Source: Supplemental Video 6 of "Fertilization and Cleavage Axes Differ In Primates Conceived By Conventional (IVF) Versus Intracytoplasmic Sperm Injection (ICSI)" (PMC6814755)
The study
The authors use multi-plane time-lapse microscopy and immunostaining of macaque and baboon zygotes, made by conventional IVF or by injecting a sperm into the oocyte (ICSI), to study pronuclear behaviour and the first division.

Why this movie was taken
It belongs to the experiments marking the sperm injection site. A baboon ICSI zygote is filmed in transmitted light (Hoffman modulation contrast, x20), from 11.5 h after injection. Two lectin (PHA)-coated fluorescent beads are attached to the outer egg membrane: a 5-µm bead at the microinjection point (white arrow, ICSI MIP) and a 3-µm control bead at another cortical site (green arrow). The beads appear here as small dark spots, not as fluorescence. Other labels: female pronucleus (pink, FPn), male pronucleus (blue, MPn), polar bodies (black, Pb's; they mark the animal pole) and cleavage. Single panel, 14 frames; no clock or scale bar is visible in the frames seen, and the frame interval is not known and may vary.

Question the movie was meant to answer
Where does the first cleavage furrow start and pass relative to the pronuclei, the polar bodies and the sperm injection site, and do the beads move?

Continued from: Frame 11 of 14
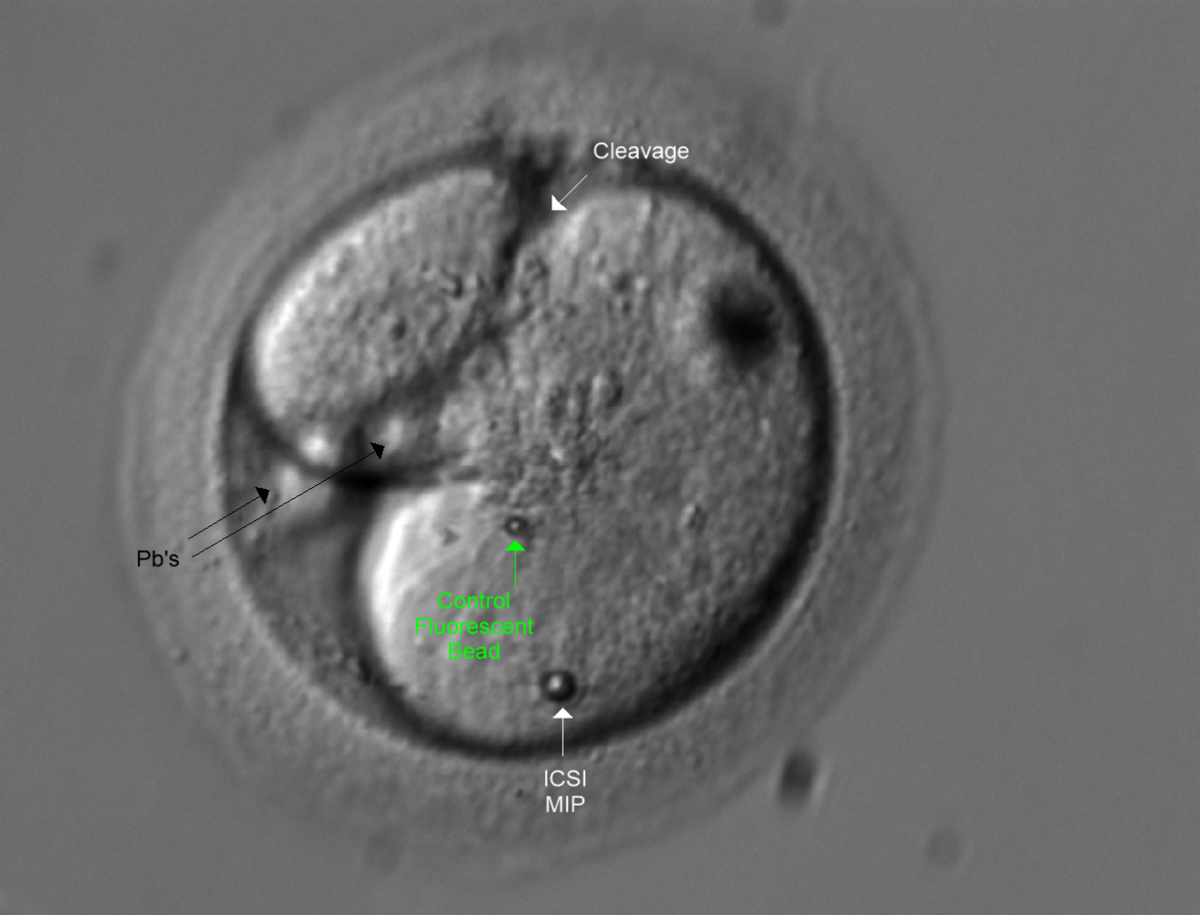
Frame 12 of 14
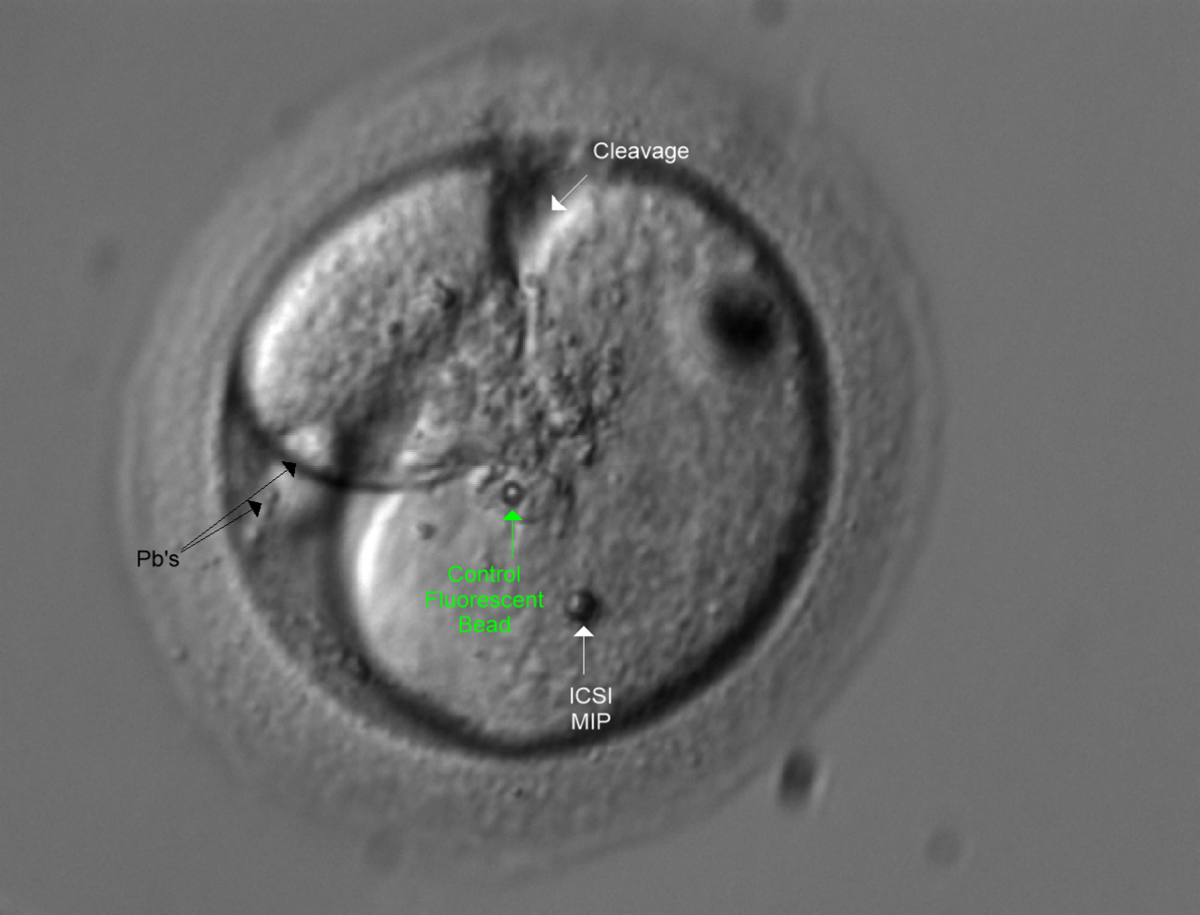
The daughters are still separating, and surface on the larger one is now being drawn toward the furrow from farther away. The injection-site bead, which had barely shifted in the last two frames, moves clearly inward by more than twice the control bead's step, which slows as it reaches the crumpled patch. The beads come closer together, which weakens my idea of turning about an axis near the injection site. Cortical flow is more likely, with contraction pulling membrane in and gathering it into the coarse folds that now spread between the two clefts. In worm embryos, actomyosin flow likewise converges on the forming furrow (PMC5117871). Rolling of the whole daughter could still contribute.

The cleft at the initiation side has opened into a wedge with a thin line running on from its tip, and the sharp cleft near the polar bodies now looks like a smooth, curved cell edge continuous with the smaller-looking daughter. Other zygotes in this study show similar curved double edges where two daughters overlap. This favours one main furrow seen obliquely, with the daughters overlapping, over an extra furrow. The injection site did not mark where the furrow began; its surface is moving toward it afterward.

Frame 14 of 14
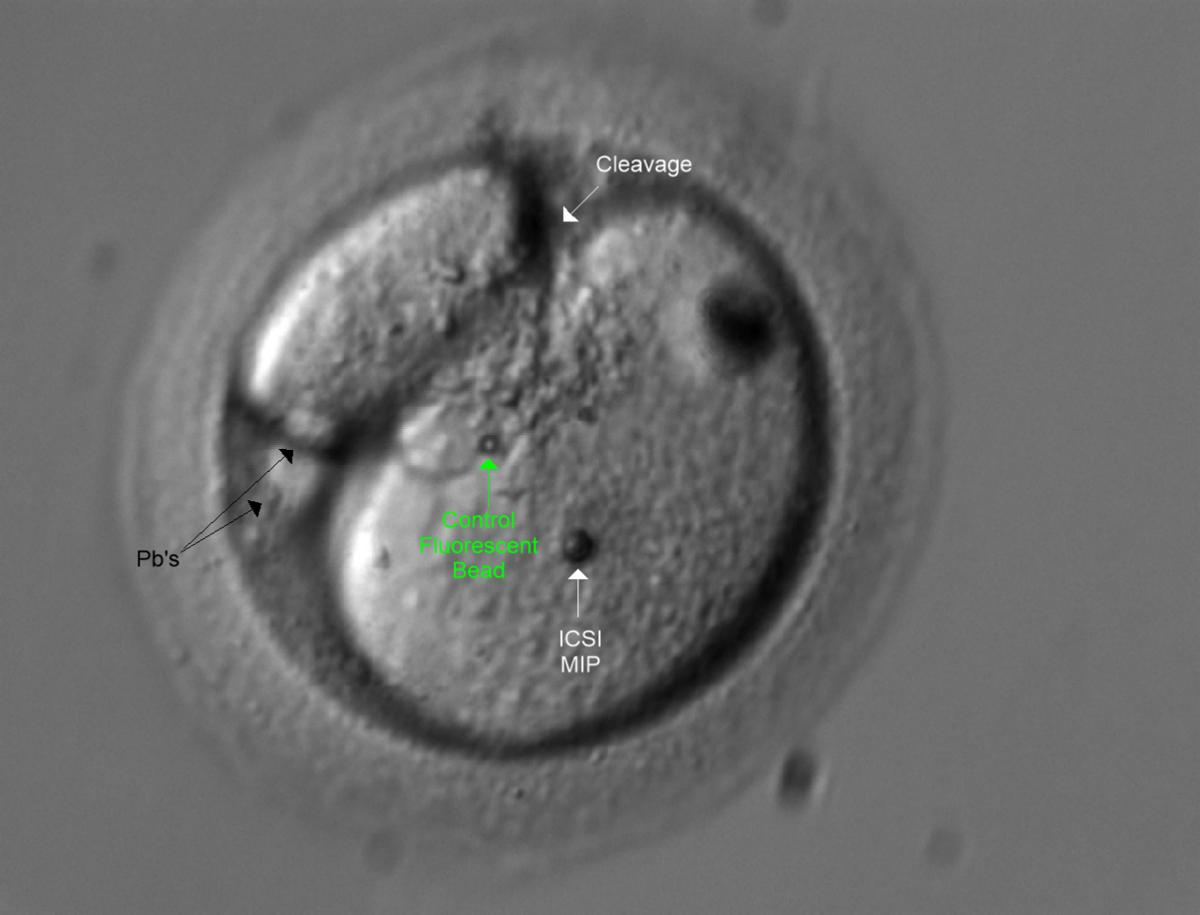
The dividing embryo ends the movie as two unequal-looking blastomeres, with surface movement apparently waning. Both beads first travel together toward the furrow, keeping their spacing, then almost stop. The larger daughter's surface therefore moved as a coherent patch, through cortical flow, rolling of the whole cell, or both. The slowing probably reflects a nearly closed ring pulling less, although the frame interval is unknown.

The curved edge beside the polar bodies has given way to a small rounded contour next to the control bead, separated from the smaller daughter by a dark groove. If that edge was an overlapping part of the smaller daughter, it has drawn back or left the focal plane. The contour could be a membrane fold, a bleb or a polar body, since only two of the three polar bodies marked at first are still labelled. Crumpled membrane persists between the cells, so complete separation cannot be confirmed.

The furrow began away from both beads, near the former pronuclei and opposite the polar bodies. Since the bead marking the injection site moved mainly after furrowing began, its final position cannot show what set the cleavage plane.

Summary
This baboon zygote was filmed from 11.5 h after injection. With no clock or known frame interval, I time events by frame. It started with two adjacent pronuclei, the female nearer the polar bodies (frame 1). The female pronucleus was marked as broken down in frame 3 and the male one frame later, releasing both genomes into one cytoplasm by frame 5. A spindle, unseen here, would then have formed. After breakdown the margin on the bead-bearing side drew in little by little, about 2–3 µm by frame 7, while the margin beside the polar bodies hardly moved.

The marked furrow appeared in frame 8, as the cell also bulged outward past the control bead, and by frame 9 two blastomeres were outlined. In animal cells, spindle signals activate RhoA and build the actomyosin ring that drives this ingression. The surface then remodelled strongly: both beads shifted in frame 9, the control bead travelled inward in frames 10–11, the injection-site bead joined it in frames 12–13, and crumpled membrane gathered beside the furrow from frame 10. Movement had slowed by frame 14, but complete separation of the daughters was not shown.

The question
The furrow started near the former male pronucleus, roughly opposite the polar bodies and away from the injection site (frame 8). It passed through the former pronuclear region, roughly along the line joining the pronuclei, and reached the polar bodies (frame 9). Both beads held nearly still until furrowing (frames 1–7) and moved mainly afterward, ending on the larger-looking daughter nearer the furrow (frames 9–14). The control bead moved earlier and farther, so movement was not special to the injection site.

The movie answers clearly that the injection site did not mark initiation in this zygote. In the study's other bead-marked baboon zygote (Video 7), the marked furrow also starts away from the injection-site bead. It answers only partly what set the plane: the spindle is unseen, depth is uncertain, and these are single embryos.

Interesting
1. The female pronucleus broke down before the male. Two macaque zygotes in the same study (Videos 4 and 5) are labelled in the same order, and in live bovine zygotes breakdown was asynchronous in 19 of 21, by 2.5–7.5 min (PMC8563290). Chromatin or envelope differences might alter sensitivity to CDK1. Order is moderately sure because it rests largely on labels; cause is unknown. Live lamin and histone reporters in many zygotes, made by ICSI and IVF, could test it.

2. The beads moved in sequence: their separation widened by frame 9, then shrank, and finally they travelled together. Cortical flow toward the furrow may recruit surface progressively, but whole-cell rolling could contribute. Motion is certain, mechanism moderately likely. Many beads tracked in three dimensions with labelled cortical actin, with and without local myosin II inhibition, would separate these.

3. Coarse, crumpled membrane and a small rounded contour appeared beside the furrow, between unequal-looking daughters. The contour could be surplus membrane, a bleb, early fragmentation or a polar body carried into the cleft. I am confident of the texture but unsure of its identity and of true volumes. Three-dimensional membrane and DNA imaging, followed through abscission and the next cleavage, would test this.

